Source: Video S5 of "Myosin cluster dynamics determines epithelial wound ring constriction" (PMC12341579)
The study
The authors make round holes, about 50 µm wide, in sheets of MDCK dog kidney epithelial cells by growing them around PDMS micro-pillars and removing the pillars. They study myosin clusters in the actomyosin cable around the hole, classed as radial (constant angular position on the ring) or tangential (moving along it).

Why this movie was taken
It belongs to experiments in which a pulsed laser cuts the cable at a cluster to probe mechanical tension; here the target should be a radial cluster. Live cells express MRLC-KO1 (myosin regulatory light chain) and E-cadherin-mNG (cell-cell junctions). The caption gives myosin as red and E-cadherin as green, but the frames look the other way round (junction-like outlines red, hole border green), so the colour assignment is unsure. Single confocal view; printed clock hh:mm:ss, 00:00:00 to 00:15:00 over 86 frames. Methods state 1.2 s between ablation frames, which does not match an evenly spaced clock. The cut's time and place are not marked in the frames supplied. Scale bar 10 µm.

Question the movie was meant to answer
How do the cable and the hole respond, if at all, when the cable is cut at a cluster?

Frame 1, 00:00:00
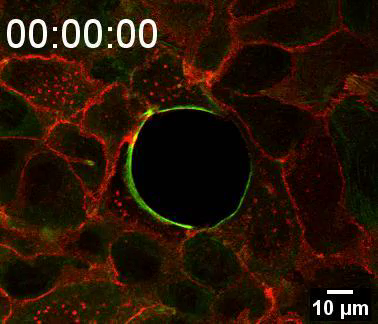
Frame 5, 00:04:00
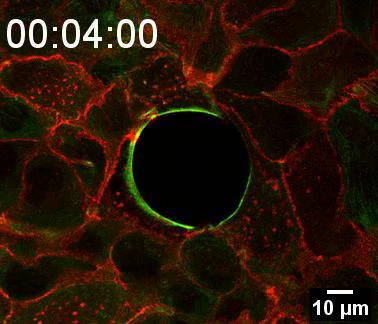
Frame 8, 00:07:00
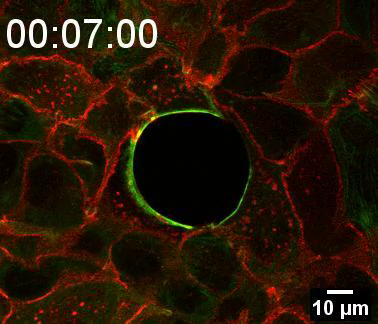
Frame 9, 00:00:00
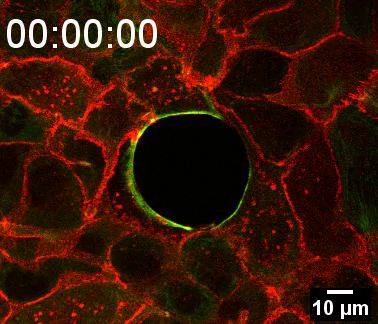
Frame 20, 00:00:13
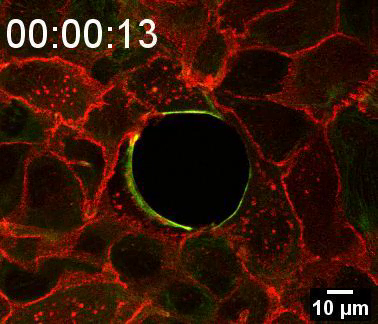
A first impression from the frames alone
A myosin cluster re-forms at the junction where the ablated one sat, then moves along the rim. The upper focus kept its angle to within about 2 degrees from 4 to 7 min before the cut, and was lost when the cable broke. A dense focus then gathers where the same junction meets the rim by 9-10 min, and slides along the rim with that junction up to 15 min. This suggests that the junction specifies the cluster site, and that the radial or tangential class may depend on whether the adjoining free edge is shortening rather than on the cluster's identity. That reclassification is inference from one event.

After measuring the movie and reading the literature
Myosin spot regrows a few micrometres away
In one laser-cut ring around a hole in a cell sheet, the myosin cable refilled over about 15 minutes and a bright spot reappeared some 3-5 micrometres along the rim from the spot that was cut, but whether a cell-cell contact set its place or carried it along is not shown.

The tests that would establish the claim either went against it or could not be run. In the one event followed long enough, the myosin focus did not return to its old angle, E-cadherin did not clearly move with it, and no second cut could be scored.

A ring of myosin tightens around a hole in a kidney cell sheet. Before the cut the upper-left focus held about 128 degrees for 7 minutes, so it looks radial over that short window, while a lower focus moved 5 degrees. The cable broke between frames 10 and 11; myosin at the focus fell from 0.82 to 0.20 of uncut cable, and both ends retreated.

Recovery took minutes: about 0.2 of normal at 1-2 minutes, half at 5-7 and nearly all by 14-15. A focus separate from the recoiled stump settled at 141-142 degrees at 8-12 minutes, stronger than the original until it faded to a similar prominence at 15 minutes. This is seen. It lies 3-5 micrometres from the old site, and ends at the angle the lower focus held before the cut. By peak projection it slid from 137 to 144 degrees, but by rim-locked tracking only from 142.5 to 145, and hardly at all if started a minute earlier.

The zooms suggest an E-cadherin apex near the new focus, but that signal is weak, the stronger band is 6-8 degrees away, and in the last minutes the two moved in opposite directions. Whether a junction sets the site is therefore untested.

The second idea, that class depends on shortening of the adjoining edge, meets a counterexample here: the edge shortened from 28 to 20.5 degrees before the cut while the upper focus stayed still. Video S3 does not rescue it: myosin and nearby E-cadherin travel together overall, but frame-to-frame correlation is 0.19 and E-cadherin farther out does not follow, so bleed-through from the cable remains possible. Video S4 stops at 4 minutes, and S7 lacks a junction marker.

The source paper already shows that a cut cable reforms with RhoA activity ahead of myosin, and its Fig S9 argues that clusters move independently of the cell edge. What remains new is the position of one regrown focus. Ordinary repair with resumed contraction is the best account. Scoring regrowth position across the authors' 19 ablations, where recordings last at least 15 minutes, would decide whether junctions matter.

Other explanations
1. Geometry: the focus barely moves and hole shape or centre accounts for the apparent slide. For: rim-locked motion only 0.5-2.5 deg from 7-8 min; the hole centre moves about 2 px. Against: 7 deg by peak projection with drift corrected. About 10% as the whole account; it does not explain regrowth.
2. The focus is material shed or carried from the lower cluster or stump. For: ends at 145 deg, the lower focus's old angle; a peak at 139-140 deg existed before the cut. Against: the lower peak stays separate throughout and the arc was nearly empty at 1-2 min. About 10%.
3. Bleaching, display or bleed-through. For: segment changes, yellow overlap. Against: ratios within each frame; the strongest red zone (150-156 deg) gives no peak at 142. About 5%.
Sub-readings of the best explanation, not separate rivals: self-organised focus anywhere in the refilled arc, favoured by Fig S9 (clusters move independently of the cell edge), versus junction-anchored focus, favoured only by the look of the zooms.

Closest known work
Nearest: PMC12341579 (source, opened, most of the text). Same: cable and myosin recovery after a cut, classes, junction confinement. Left as new: only the position of one regrown focus, 3-5 um from the cut one, with uncertain relation to the junction.
PMC6037471 (opened at passages): fly germband vertices slide with E-cadherin and myosin II enriched there. Same: moving vertices with myosin. Differs: no free edge, no regrowth after cutting.
PMC4309897 (opened at passages): cutting edge actin bundles relaxes a gap edge. Differs: no regrowth site in the passages.
PMC4510701, PMC7810754, PMC3994776: search summaries only, not opened.

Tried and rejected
Tests the claim needs: (1) angle-time tracks of myosin and E-cadherin here: run, weak or against co-motion. (2) Return to the original angle: run, against, 7-14 deg away. (3) Other cuts: not possible, S4 too short, S7 unmarked. (4) Class versus edge shortening: run within this movie, against; across cuts, not possible. (5) Cluster and junction in an uncut ring: run on S3, ambiguous, outer E-cadherin band does not follow.
Also: the uncorrected mean-band kymograph gave an apparent pre-cut drift 127-131 deg that drift correction mostly removed. The S7 kymograph was uninformative. Searches returned nothing closer. Withdrawn from my first draft: free edge '19 to 9 deg', S3 as support, 'stronger than the original' for the last minute.

